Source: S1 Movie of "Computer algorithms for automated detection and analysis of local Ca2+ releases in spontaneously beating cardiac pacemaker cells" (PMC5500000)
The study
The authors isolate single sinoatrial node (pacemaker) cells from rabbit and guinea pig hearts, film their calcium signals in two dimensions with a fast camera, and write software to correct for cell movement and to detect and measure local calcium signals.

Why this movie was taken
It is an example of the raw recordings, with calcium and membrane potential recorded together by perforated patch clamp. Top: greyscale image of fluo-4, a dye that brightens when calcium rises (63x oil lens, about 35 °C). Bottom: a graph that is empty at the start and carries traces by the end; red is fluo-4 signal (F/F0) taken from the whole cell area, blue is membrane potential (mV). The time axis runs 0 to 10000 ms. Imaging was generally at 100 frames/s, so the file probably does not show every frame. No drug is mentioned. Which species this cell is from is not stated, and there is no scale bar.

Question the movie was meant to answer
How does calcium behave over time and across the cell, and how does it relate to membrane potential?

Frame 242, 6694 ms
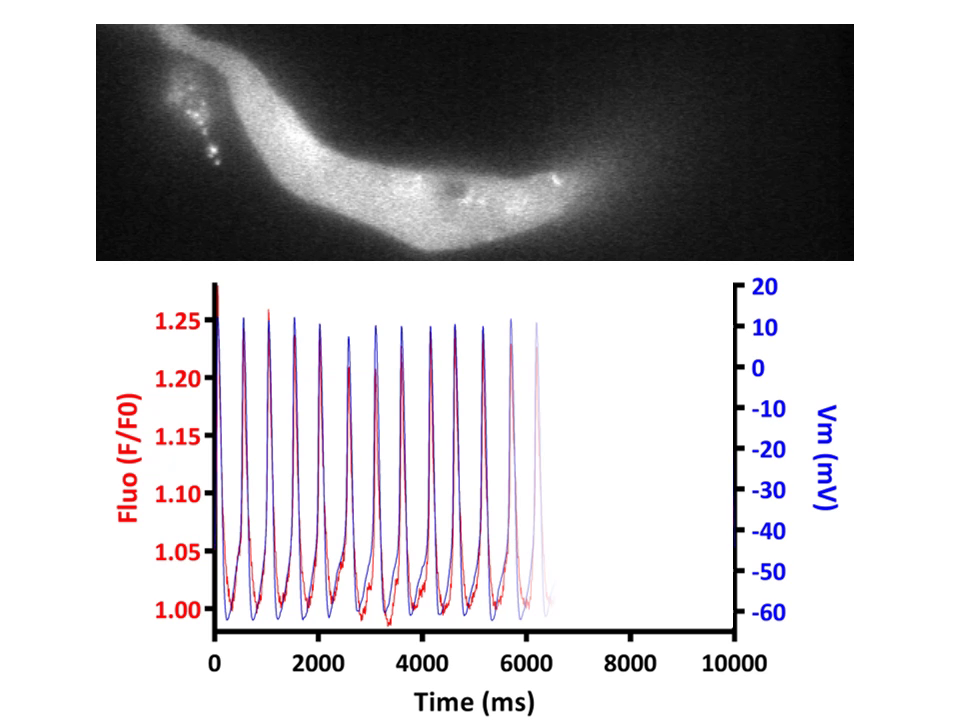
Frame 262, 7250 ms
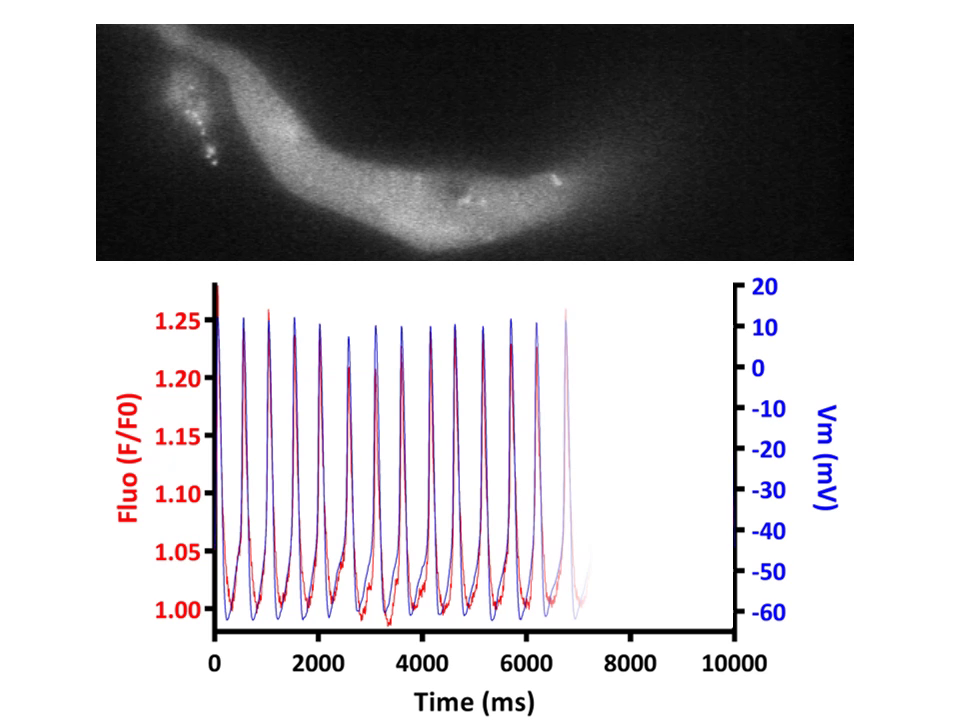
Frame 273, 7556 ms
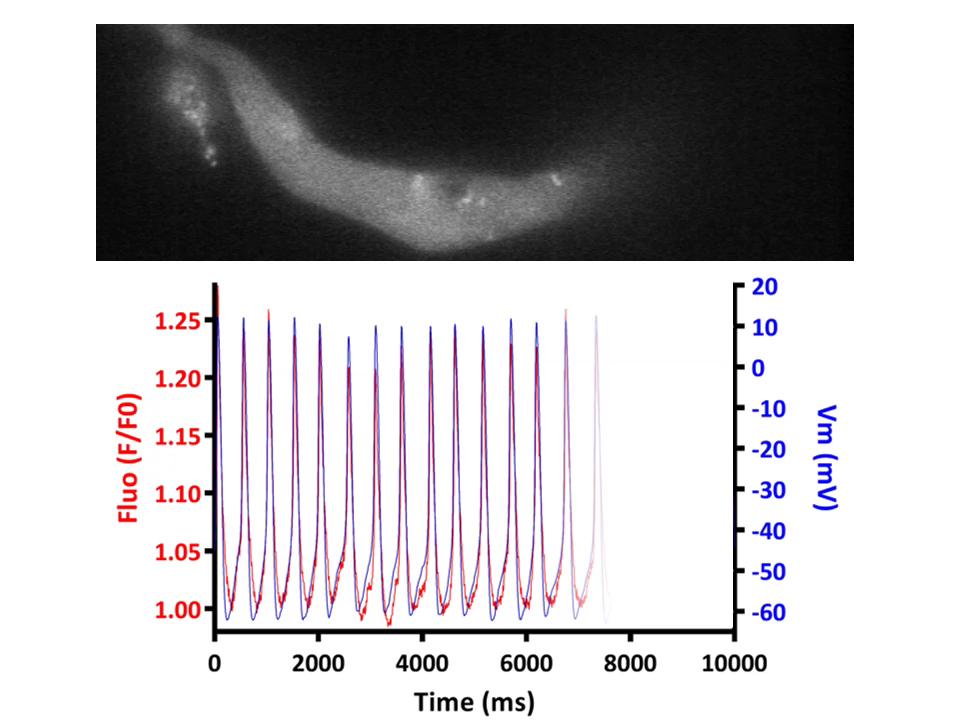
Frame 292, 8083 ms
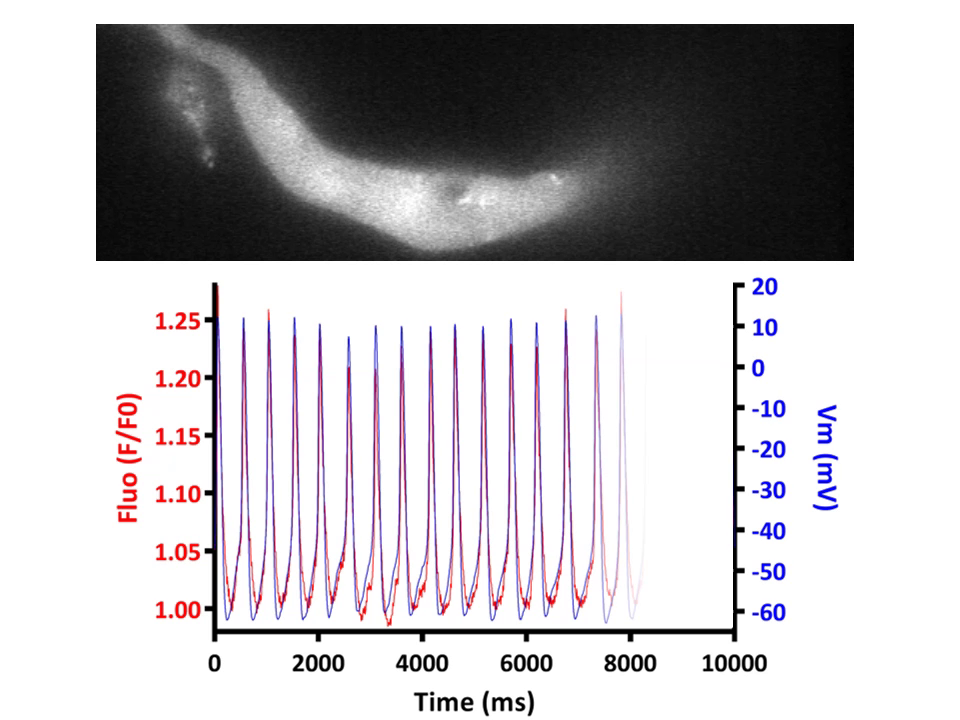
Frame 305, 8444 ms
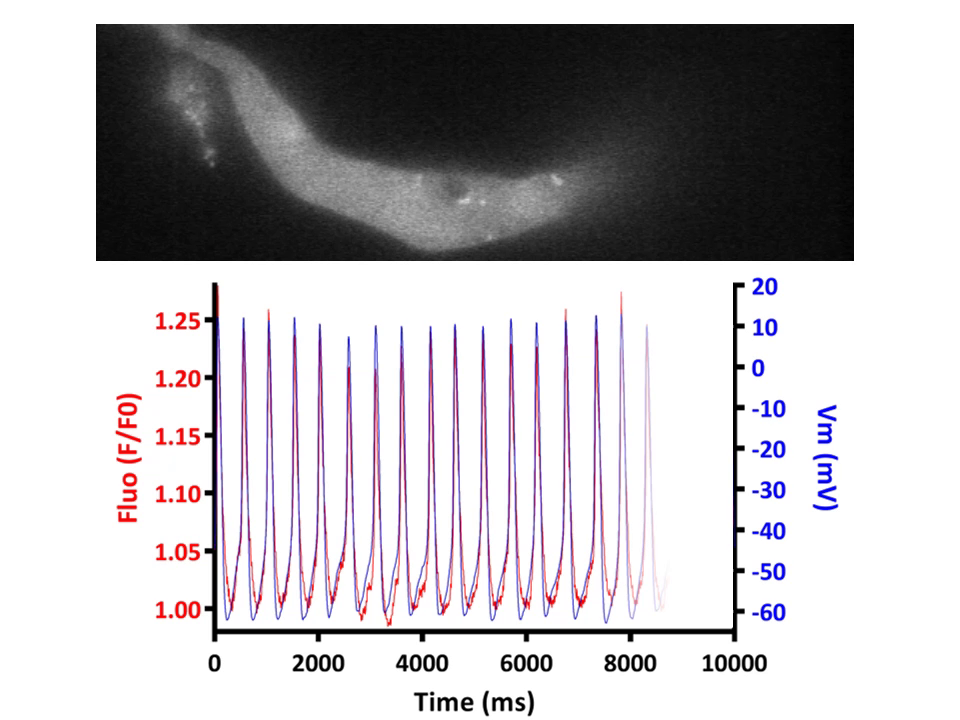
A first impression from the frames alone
Intense calcium patch in the belly just after the cell-wide peak. Frames: at 7694 ms a broad patch below the dark patch far outshines the rest of the cell, about one image after the peak, then spreads and fades. Related but differently placed or timed patches follow other beats: near 3194, 6694 and 8556 ms. The next interval is ordinary (~500 ms), so this large release does not visibly speed the next beat. Inference: ryanodine receptor clusters away from the membrane that L-type entry failed to fire are recruited late as a wavelet. A deep site might drive little exchanger current, which would explain why a large release has little effect on pacing. Local thickness adds brightness, but does not explain a brief patch absent at other beats.

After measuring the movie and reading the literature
Late calcium burst in a pacemaker cell's belly
In 2 of 20 heartbeats of one pacemaker cell, the same region of the cell's belly gave a large extra burst of calcium just after the cell-wide peak had passed; why it happens, how deep it lies and whether it sits beside the nucleus were not tested.

Cause, depth and nuclear position cannot be tested here: there is no drug, stain, z-section or full-rate record. What can be tested is whether the burst exists, and it does, on 2 of 20 beats in one cell.

Pairing 20 imaged peaks with 20 graphed beats puts it at beat 15, one file frame being about 33 ms. Between frames 277 and 278 the rest of the cell dims while the belly brightens from 183 to 213 units. Relative to each pixel's usual behaviour the patch reaches +0.78 F0 and fades over about four unique frames. Local structure shifts no more than half a pixel; clipping only hides part of its height. Focus was not measured separately.

Beat 12, not listed by the first reader, gives an equally strong patch in the same region, drifting left over three unique frames. With an inferred scale (pixel) its edge moves at roughly 100 um/s, in that single event. In the other beats this window stays at 0.17 or less, with a weaker, later patch at beat 4. Against a unique site: the window was chosen after the fact, the right end shows late residuals at beats 10 and 13, the map is unreliable at beats 6 to 9, and the two events first appear at different edges of the belly.

On ordinary beats an oval belly zone rises less and decays slowly, and the beat-15 residue lies over it; the beat-12 residue is weaker. Cardiac nuclei behave this way, but calling this zone the nucleus is a guess at about even odds.

The best account is a late, local store release. Late sparks and ripples of similar speed are known in rabbit ventricular cells, and pacemaker cells have smaller local releases on the falling transient. What is left as new is the size, the timing and the reuse of one region in a pacemaker cell. The first reader's cause, deep clusters missed by L-type entry, is untested, and the belly had already risen about normally at the peak. 'No effect on pacing' is weak: the two following intervals, about 485 ms, are slightly shorter than the others' mean, about 520 ms, but within the spread, with 19 ms graph pixels.

The source paper notes releases on the decaying transient in general; the passages and figures read do not describe this event. The other movies contain too few decays to test recurrence.

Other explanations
1. Deep clusters that L-type entry failed to fire, recruited late (first reader). For: late onset, drift at beat 12. Against: at the global peak the belly had already risen about as usual (1.59 and 1.64; most other beats 1.46 to 1.71). Depth and trigger untested; blur could hide a small silent pool. About 30%, as one version of the best explanation.

2. Sites firing twice, or an unusually early diastolic LCR. For: early LCRs on the falling transient are known in these cells. Against: about 33 ms is short for refilling, and early LCRs are small (all LCRs mean 7.1 um2; here about 95 um2). About 25%.

3. Plain nuclear or thick-region lag. For: the oval decays slowly on every beat. Against: it should then appear on every beat; the others give 0.17 or less. Under 5% as sole cause.

4. Motion, focus, splice or display scaling. For: the cell contracts, the map is unreliable at beats 6 to 9, and focus was not measured separately. Against: in-plane shift 0.5 px or less, several unique frames, neighbouring areas fall. About 5%.

5. IP3-receptor release near the nucleus. Untested. About 7%.

Pacing. Intervals after beats 12 and 15 are 25.1 and 25.7 graph px (about 485 ms), against 27.2 +/- 2.1 px (about 520 ms) for 15 others; both are slightly SHORTER, which goes against 'no effect' but is within the spread (n = 2). The deepest diastolic potential follows beat 15. One graph pixel is 19 ms, so a small effect is not excluded. Weak exchanger current at a deep site is untested.

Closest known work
Nearest: PMC5796647 (opened), late Ca2+ sparks and ripples in rabbit ventricular myocytes. Same: release after the upstroke on the falling transient, short-range spread (about 114 um/s). Differs: ventricular cells, confocal line scan, spark-sized events mostly from well-coupled sites.

PMC3695077 (opened), rabbit SA node cells, 2D imaging with patch clamp. Same: LCRs begin on the descending transient, about half 'early'. Differs: those begin about the maximum diastolic potential and are small and brief.

PMC6373492 (opened), rat ventricular cells: nuclear transients delayed and slow. Supports the slow oval only; passages read do not describe intermittent bursts.

PMC11592670 (opened): RyR network under the membrane of rabbit SA node cells; background.

Left as new: only the size (~95 um2), the timing next to the peak, and the reuse of one region on 2 of 20 beats in one spontaneously beating SA node cell.

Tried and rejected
In-plane motion (shift 0.5 px or less); axial focus not measured separately. Duplicate frames. Saturation as a cause. Constant thickness or loading (removed per pixel; patch absent on other beats). A diastolic precursor in the window: residuals before beats 12 and 15 are -0.007 and +0.015, not unusual. Longer interval or altered repolarization: nothing outside the spread; intervals slightly short; graph too coarse. Residual maps at beats 6 to 9 are unreliable. Not run: nuclear stain, z-sections, drug block, full-rate data (none available); a blind whole-cell scan of all late patches (no calls left).

